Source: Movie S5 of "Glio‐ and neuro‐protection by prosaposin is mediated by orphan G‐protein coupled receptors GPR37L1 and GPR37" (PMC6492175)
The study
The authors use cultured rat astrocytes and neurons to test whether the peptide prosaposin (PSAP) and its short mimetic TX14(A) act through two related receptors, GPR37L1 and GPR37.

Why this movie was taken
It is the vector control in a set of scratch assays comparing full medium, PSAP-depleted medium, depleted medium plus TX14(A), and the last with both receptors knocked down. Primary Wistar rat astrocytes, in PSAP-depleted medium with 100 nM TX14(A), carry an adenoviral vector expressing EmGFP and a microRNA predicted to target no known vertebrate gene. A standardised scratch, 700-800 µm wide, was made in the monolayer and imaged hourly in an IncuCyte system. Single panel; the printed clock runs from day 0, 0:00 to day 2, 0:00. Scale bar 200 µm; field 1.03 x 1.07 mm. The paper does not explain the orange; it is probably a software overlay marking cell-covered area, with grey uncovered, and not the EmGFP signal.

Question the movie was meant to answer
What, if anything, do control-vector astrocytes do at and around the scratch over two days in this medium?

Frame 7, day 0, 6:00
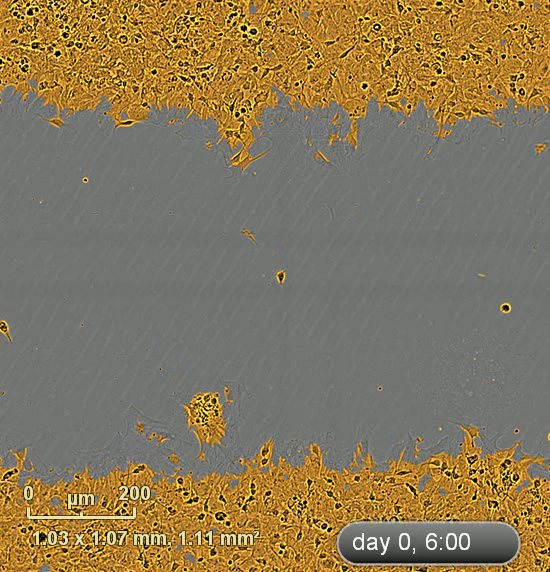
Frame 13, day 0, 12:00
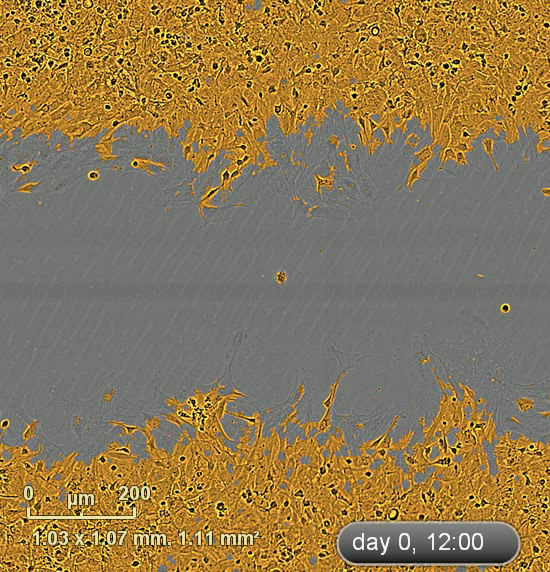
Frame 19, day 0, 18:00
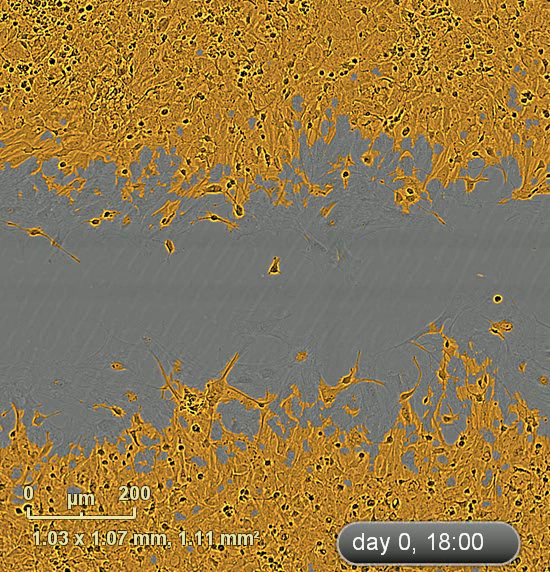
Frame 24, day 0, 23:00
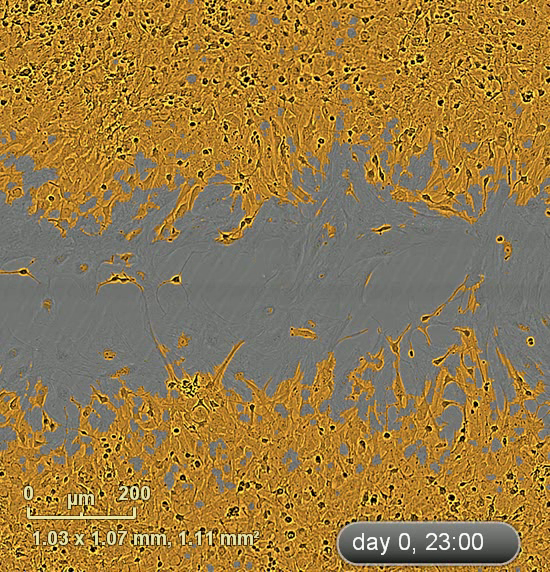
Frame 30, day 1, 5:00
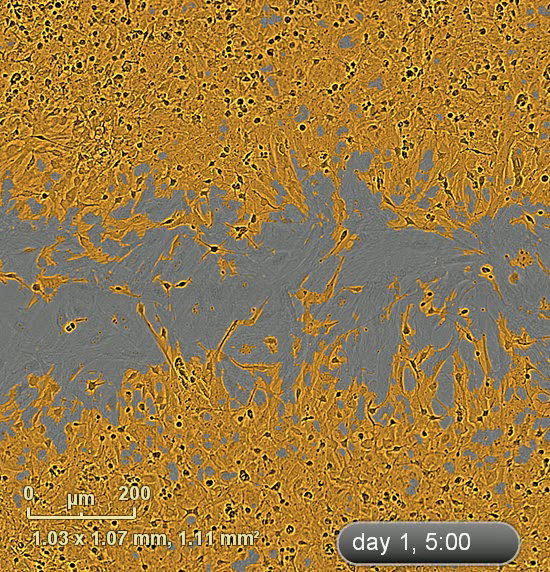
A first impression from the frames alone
Closure in two waves: very flat nucleated astrocytes cover the gap hours before the dense sheet arrives. Frames: fine streaks, lamellae and visible nuclei occupy most of the gap by about day 1, 5:00-11:00, while the overlay-marked dense margins still stand far apart and thickening continues to day 2, 0:00. Inference: closure may have two separable steps, an early monolayer of extremely spread cells and a later thickening by followers or by contraction of the flat cells. A treatment could change one step and not the other. An overlay-based closure value would report mainly the second, so a receptor effect measured that way might be on thickening or compaction as much as on migration.

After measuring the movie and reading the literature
Thin cells partly fill wounds scored open
In all five films, very thin astrocytes spread into the scratch before the compact cells that the software marks, and in the two films of poorly healing wounds roughly half or more of the wound is covered although only 13-24% is marked.

What cannot be tested comes first: there are no membrane or nuclear labels, no replicate wells and no raw phase images. Whether flat cells compact or are joined by followers, and why, stays open.

The reader was right about what lies in the gap. The unmarked grey in the control-vector movie starts as bare plastic with fixed faint streaks and from about 12 h fills from both margins with lamellae, fibres and nuclei that the overlay ignores. With texture calibrated on bare plastic, half the wound is covered at 12 h, 80% at 23 h and 95% at 28 h; the overlay reaches 50% at 23 h and 80% at 40 h. Well away from any orange, grey goes from 4% cell-textured at 3 h to 85% at 30 h. The same lead appears in both other closing movies, and unmarked flat cells are present in 5 of 5.

"Two waves" is not supported. Both fronts leave together and drift apart, flat and dense form a continuum, and 22% of pixels become dense with no flat stage. One graded front fits.

In the two impaired movies (one depleted, one knock-down field) the overlay marks 24% and 13% at 48 h, yet flat nucleated cells hold much of the rest. How much depends on the threshold: bare area is 17-42% and 24-47%. Relative to control, the overlay advances at 0.19x and 0.10x, coverage at 0.42x and 0.37x, or 0.31x and 0.29x with the strict threshold. At equal 50% cover the overlay is 0.28-0.32 in closing movies against 0.18 and 0.09; strictly, 0.32-0.38 against 0.24 and 0.13. The direction survived each threshold tried; the depleted movie's difference is modest. Marked pixels there are also less stable: 26-36% revert to flat in 6 h, against 6-7%, which suggests passing cells.

The paper plots only relative wound density (Figs 3, 4 and 5) and paints the depleted gap open. Overlay area agrees with the plotted value in 4 of 5 conditions; the knock-down field does not (13% against 30%). The motility conclusion stands, since coverage is slower too. Inference: such wounds are thinly covered rather than empty, and the reported metric may overstate the deficit. Fewer cells leaving the sheet and spreading further would explain this without a second programme.

That thin astrocytes defeat phase outlines is known (PMC3866173); this is a new case. Test: label membranes and nuclei in all conditions and score cover and nuclear density separately.

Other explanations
1. Bare plastic (the refuter). Against: loss of the static streaks, moving lamella edges, nuclei. 0.03.

2. Codec bleed next to orange. Real close by, but does not reach >8 px, where flat is 0.85 at 30 h in S5. As main cause 0.03.

3. One process limited by supply: fewer cells leave the sheet and each spreads more. For: smooth divergence and continuous texture. Pure time-rescaling is disfavoured by overlay at matched cover, weakly for S2. This fits as well as two programmes. 0.6; preferred.

4. Two cell types: compact process-bearing cells over or among flat ones. For: isolated compact cells appear in the grey ahead of the margin, and in S2 and S4 26-36% of dense pixels are flat 6 h later against 6-7% in the closing movies, as transient travelling cells would give. That same figure weakens reading S2/S4 overlay as settled sheet. No marker. As a contributor 0.4.

5. Contraction of flat cells rather than arrival of followers. 64% of S5 flat pixels are dense 6 h later; margin advance and arriving cells are visible, contraction not separable. Open.

6. Imaging differs between movies. Overlay texture inside (26-33) and at edges (18-22) is similar, but bare thresholds differ (3.1-4.5). With one common threshold of 4.5, S4 at 48 h is 43% bare instead of 24%, while matched-cover differences remain. As the cause 0.05.

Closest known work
Nearest, opened in passages: PMC3866173. Human hNT astrocytes are very large and thin, so low phase contrast defeats automatic outlines. Same cause. Differs: cell-tracking method, no scratch time course, no PSAP comparison.
PMC521074 (opened in passages): BS-C-1 scratch assay defining a lamellar region between actin and nuclear margins. Same two-edge idea; differs in cell type and in being lamellae, not whole flat nucleated cells.
PMC7991799 (opened in passages): advises other threshold settings for cells with thin lamella. Technical match.
PMC6527382 (opened in passages): confluence-based migration assay; passages read do not raise thin-cell under-detection.
PMC4506581 (abstract opening only): closure measures do not separate mechanisms; different axis.
PMC7456509, PMC7174957 (openings only): astrocyte scratch assays, no flat/dense split seen.
Left as new: in these PSAP-depleted and knock-down fields, wounds marked 13-24% hold cells over roughly half to four fifths. No such re-analysis found.

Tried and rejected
A first loose texture threshold (3.0-4.5) gave up to 67% false positives beside the sheet at frame 1; replaced by per-movie calibration and a far-from-overlay measure, then tested at 1.25x, 1.5x and two common thresholds.
Temporal difference alone was dropped: skipped codec blocks (10th percentile 0 in S1).
Discrete waves: no slope break or texture valley found in S5.
My first version said wounds were "mostly" covered, with bare 17-24%, and matched-cover differences of 2-3.5 fold. The stricter threshold gives bare 42-47% and, for S2, a 1.5-fold difference, so both claims are narrowed.
The "never dense" pixel statistic in a check is inflated by passing single cells and was not used.

